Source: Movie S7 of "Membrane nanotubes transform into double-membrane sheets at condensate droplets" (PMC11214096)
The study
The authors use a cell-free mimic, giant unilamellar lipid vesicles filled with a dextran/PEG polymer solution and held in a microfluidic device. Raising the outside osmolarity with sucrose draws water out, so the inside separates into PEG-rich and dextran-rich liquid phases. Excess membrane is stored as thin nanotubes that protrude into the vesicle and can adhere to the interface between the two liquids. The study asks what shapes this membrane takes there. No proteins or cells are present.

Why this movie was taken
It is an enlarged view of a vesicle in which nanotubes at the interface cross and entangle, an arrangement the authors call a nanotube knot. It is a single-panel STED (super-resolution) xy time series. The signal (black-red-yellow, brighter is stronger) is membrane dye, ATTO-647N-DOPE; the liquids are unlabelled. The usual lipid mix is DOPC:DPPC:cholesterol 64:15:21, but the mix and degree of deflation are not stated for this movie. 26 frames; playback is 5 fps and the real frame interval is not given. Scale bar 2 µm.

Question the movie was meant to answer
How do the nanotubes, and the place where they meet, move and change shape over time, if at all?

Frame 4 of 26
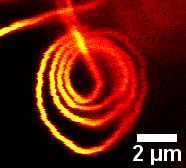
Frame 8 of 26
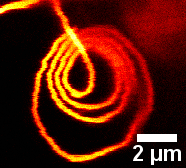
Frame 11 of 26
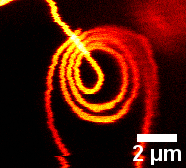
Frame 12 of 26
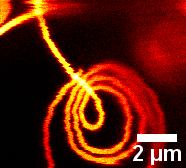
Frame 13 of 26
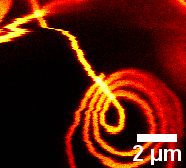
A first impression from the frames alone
Loops shorten one after another: the teardrop first, then the second loop once the teardrop stops shrinking. Seen: the teardrop's perimeter falls from about 6.2 to 3.9 µm by frame 17 and then stays near 3.6 to 4 µm. The second loop holds its reach until about frame 14 and then draws in, while the third changes little and a lasting gap of about 1.3 µm opens between them. Over the same period the exposed strand grows from about 1.1 µm to at least 5.6 µm. Established: bending a tube into a smaller loop costs more elastic energy. Inference: pull on the strand takes tube from the nearest turn until the teardrop's bending resistance balances the pull, after which further length is passed from the next turn through both crossings. A nanotube coil would then be a sliding, self-limiting store of tube length.

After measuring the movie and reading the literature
Loops of a membrane-tube coil shrink unequally
In the one coil filmed (1 of 1), the innermost loop of a knotted membrane tube halves in perimeter and then stops while the next loop, already shortening, carries on and the tail grows, which fits tube slipping through its crossings although the lengths do not fully balance.

This is one coil in one movie. Length in three dimensions, force and real time cannot be tested, and the lengths seen in the image plane do not balance fully.

The movie shows a nanotube wound into about four nested turns, with its tail lying across them in a bright overlap. Figure 5H shows this coil in its vesicle. The caption says the tube fluctuates 'while keeping the nanotube knot shape intact'.

The loop shapes do change. The innermost, teardrop loop shortens from 6.5 µm in frame 4 to about 3.5 µm in frames 14-15, then stays at 3.0-3.7 µm; moving the tracing points alters this by about 0.1 µm. Segmenting its dark interior gives the same course, 1.84 to 0.43 µm² and then flat. All measures put the stop near frame 15. The second loop goes from 9.8 to 6.7 µm. About 1.0 µm of that is lost before the teardrop stops and 2.2 µm after. The rate rises only slightly, and the onset could not be fixed: the estimates disagree. So the first reader's strict order is not confirmed; the losses overlap. The third loop changes little, with a slight late fall. The tail lengthens from 1.0 to 3.9 µm by frame 12 and to at least 5.7 µm by frame 22.

Foreshortening alone does not fit: the teardrop halves in both axes while the outermost loop grows by nearly 2 µm. Bleaching does not fit either, since the teardrop's line brightness does not fall while it shrinks.

The best inference is that tube slides lengthwise through its crossings into the tail. Over frames 4-22 the inner two turns lose roughly 5.3 µm and the tail gains at least 4.7 µm. Two measurements go against a simple account. The outermost loop gains length that the inner turns cannot also supply, and between frames 12 and 14 the inner loops lose about 1.2 µm while the tail gains nothing. The tail is measured to another tube that may move, which could explain the second but is unproven. Redistribution between loops is a real rival.

Why the teardrop stops is untested. Bending could do it, but my estimated balancing force is only about 0.02 pN, so friction, adhesion or drag may decide.

None of three other knot movies shows a complete coil. Of papers opened, silk slip knots share the mechanics; a recalled paper on self-tightening surfactant nanotube knots could not be opened. I rate this a new case of a known kind. What remains new is limited: in this one coil, a knot called intact loses length unequally from neighbouring turns.

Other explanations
1. Foreshortening by interface tilt as the whole cause: about 5%. Against: both teardrop axes halve (2.01 to 1.0 and 1.19 to 0.5 µm) while the third loop holds and the outermost grows. Tilt may still add to the outer loop and strand gains; 3D was not available. 
2. Focus, bleaching or display threshold: about 3%. Against: the hole is thresholded relative to its own ridge and background, and ridge brightness does not fall over f4-15 (380-485). 
3. Redistribution among loops (inner to outer), with strand growth largely from motion of the crossing tube: about 25%. For: outer loop gain, and no strand gain in f12-14 as inner loops shrink. Against: teardrop loss in f4-10 (1.7 µm) only about equals the outer gain, leaving strand growth unfed. It too needs sliding. 
4. Tube returns area to the vesicle or changes width: about 10%. Line half-width shows no trend but is too noisy to exclude it (106-217 nm). 
5. Stop set by jamming, adhesion or drag, not bending: about 50%, inseparable here.

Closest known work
Nearest opened: PMC11214096 (source): same coil, described as shape-intact; unequal loop shrinkage is not reported. 
PMC4751510 (opened): slip knots in silk, fibre runs through a loop under pull with friction. Same mechanics, macroscopic, no membrane or nested turns. 
PMC6465328 (opened by keywords): review of this vesicle system; no passage on knots, coils or entanglement. 
PMC6081385, PMC8832490, PMC3211838: abstracts only; vesicle nanotubes, no coil. 
Lead from memory, untested: a 2004 PNAS paper on self-tightening knots in surfactant nanotubes; guessed id PMC419538 not in the collection, not returned by searches. What would be left as new: a spontaneous multi-turn coil losing length unequally from neighbouring turns, with the innermost stopping at about 3.2 µm.

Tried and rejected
Start of loop 2 shortening: three estimates disagree, so no onset is claimed. Radial peaks from the teardrop centre depend on the centre. Ray perimeter ran up the knot and was erratic. Out-of-focus patch as a fixed reference failed, its maximum sat at the crop edge. Tube width too noisy. Outer-loop ellipse is rough (16.3-17.6 µm at f1-4). Strand after f14 is a lower bound; outer loop leaves the frame after f10; frame interval unknown. So length conservation and speed could not be tested.

